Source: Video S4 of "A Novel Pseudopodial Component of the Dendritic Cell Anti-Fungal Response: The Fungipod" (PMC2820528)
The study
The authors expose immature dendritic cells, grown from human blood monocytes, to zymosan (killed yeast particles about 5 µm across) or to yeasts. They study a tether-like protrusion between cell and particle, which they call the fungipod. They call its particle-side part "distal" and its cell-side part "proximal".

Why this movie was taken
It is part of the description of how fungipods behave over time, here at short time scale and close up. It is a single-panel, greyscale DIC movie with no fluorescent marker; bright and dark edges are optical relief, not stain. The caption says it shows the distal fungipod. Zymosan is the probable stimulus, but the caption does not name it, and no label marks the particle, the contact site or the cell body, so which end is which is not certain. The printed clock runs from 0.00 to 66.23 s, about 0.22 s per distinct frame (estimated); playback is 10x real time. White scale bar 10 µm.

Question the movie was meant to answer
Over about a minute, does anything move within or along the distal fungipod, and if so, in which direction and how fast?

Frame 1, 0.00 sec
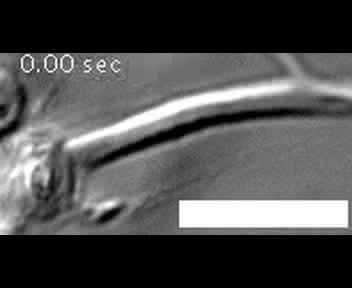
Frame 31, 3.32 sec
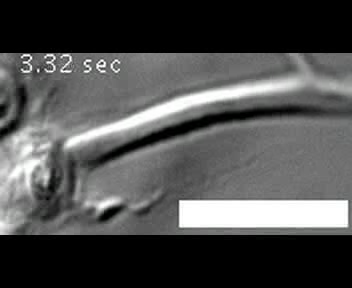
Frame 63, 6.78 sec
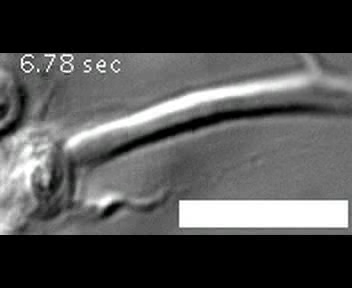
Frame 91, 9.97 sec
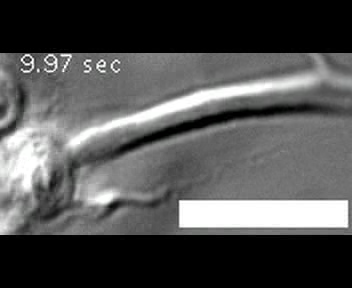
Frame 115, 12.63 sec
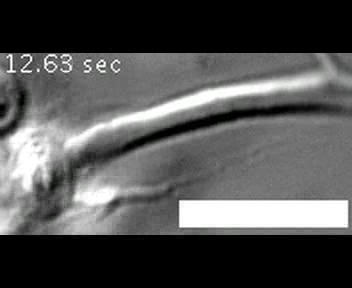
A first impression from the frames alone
The stalk streams away from a fixed attachment as one linked unit, with length supplied near the base. Seen: the side-process junction, the early bends, the shoulder, the lower-border step and the late bend all travel away from the mass at about 0.15-0.22 µm/s, with no visible reversal in 66 s. The attachment, the rim and the fold's root stay nearly in place, so whole-field drift and uniform stretching fit poorly. New features first appear within about 2 µm of the attachment, and the stalk does not thin, so about 11-12 µm of stalk enters there. Inference: if the mass is the particle contact, material flows from particle toward cell, as actin assembly at the contact would produce. The movie shows no actin, and pulling from the far end with feeding at the base is not excluded. A phagocyte that builds a treadmilling stalk at a particle instead of a cup would be unusual.

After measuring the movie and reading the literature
Yeast-holding stalk flows away from the particle
In this one recorded stalk of a dendritic cell, material and surface shape slide away from the attached yeast particle at about 0.16 micrometres per second while the attachment stays put, a flow that the source paper already reports and plots.

The decisive test of the mechanism, marking actin in the stalk, cannot be made in this unlabelled movie. What follows establishes motion, not its cause, in one stalk.

The first reader saw a dendritic cell's stalk stream away from a fixed granular mass and proposed that it is built there. The motion is real. Along the curved stalk, streaks leave the mass and run parallel. Of 212 measured windows beyond 3 µm, 209 move away from the mass; the three exceptions fall in the first 3.3 s. Median speed is 0.158-0.167 µm/s at eight positions, with no gradient (slope 0.0005, interval -0.0015 to 0.0016 µm/s per µm). Synthetic shifts are recovered, and mass, rim and neighbouring particle move at most 0.18 µm while the stalk travels nearly 11 µm. Speed rises from near zero at the rim to the plateau by about 2 µm, an upper bound because windows there include the rim. A side process and the width pattern travel at about 0.17 µm/s.

Three findings narrow the reader's wording. Followed pieces thin slightly, in 29 of 40 samples, median 4.5%. Near and far speeds hardly fluctuate together (r = 0.13). Pair separations change both ways, median -10%. Edge speeds are also higher far out than near, unlike the texture. So the stalk moves at one average speed with little deformation; a rigid or tightly linked unit is not shown.

One other movie of five could be measured. Chitin stalk S7 moves at about 0.165 µm/s mid-stalk and slows to 0.07 toward the cell, so equal speed is not general along a whole fungipod. The 250x movies cannot test it.

The paper already has this. It cites this movie for rearward flow, gives 225±55 nm/s in 8 fungipods, and Fig 4A-B shows what appears to be this field with zymosan at the mass. That settles direction: particle to cell. Fig 8A proposes polymerization at the particle-side tip; actin, cortactin and cytochalasin data fit but do not locate assembly in a moving stalk. Pulling from the cell end remains possible, about 10%; slight thinning would suit it, whereas kinking and supercoiling elsewhere argue against it.

What remains is a speed profile along one stalk, and an outline that moves with the interior. The latter need not mean moving membrane: in Dictyostelium, surface waves match actin flow while membrane markers stay put. This is a sound re-observation of a published result, with little new.

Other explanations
1. Pulling from the far end with passive feeding at the base: about 10%. For: equal speed everywhere is also expected of a pulled rod, and slight thinning (median -4.5%) would fit mild tension. Against: growth, kinking and supercoiling of other fungipods (Figs 1J, 4G-I, S5); tracked pairs do not lengthen on the whole (9 of 24). My bend-angle test was too noisy.
2. Ripples over a still core: about 2%. Against: texture, width and a side process move together; the paper's DiI edges are flat.
3. Uniform stretching as the main motion: about 1%. It predicts speed rising in proportion to distance; the measured slope is zero within 0.0016 µm/s per µm beyond 3 µm. Mild added strain is not excluded.
4. Rotation of a helical rod as sole cause: about 1%. Rotation is reported by the paper, but the side process is displaced along the stalk.
5. Drift, focus or codec: under 1%. References move at most 0.18 µm. A disturbance at 11-14 s briefly blurs the base.

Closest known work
Nearest: PMC2820528 (source, opened): same movie, direction, origin, speed range and proposed mechanism. Left over: speed profile along one stalk, and outline and side process moving at about the same speed.
PMC12849310 (opened, passages read): Dictyostelium surface waves move at the speed of actin flow while beads and a membrane marker stay still. Same link of outline to actin flow; differs in cell, geometry and absence of a particle contact.
PMC6310289 (opened by keyword, which returned only references): EPEC actin pedestals, similar geometry; gave no flow measurement to compare.
PMC2737101, PMC10152149 (search openings only, not opened): bead comet tails, the analogy the source draws.
Searches returned no other fungipod flow paper; that covers the open subset only.

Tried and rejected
'No thinning', 'width frozen at birth' and 'rigid' from my first draft: withdrawn after a check. Near/far coupling in time: r = 0.13, no support. Bend angles in the moving frame, push versus pull: too noisy. S7 smooth part: reads zero because texture runs along the axis, not counted as absence. Phase correlation failed on an argument, replaced by bounded cross-correlation. Lower edge near the base loses contrast. Side-process row y = 74 jumped features and was dropped.

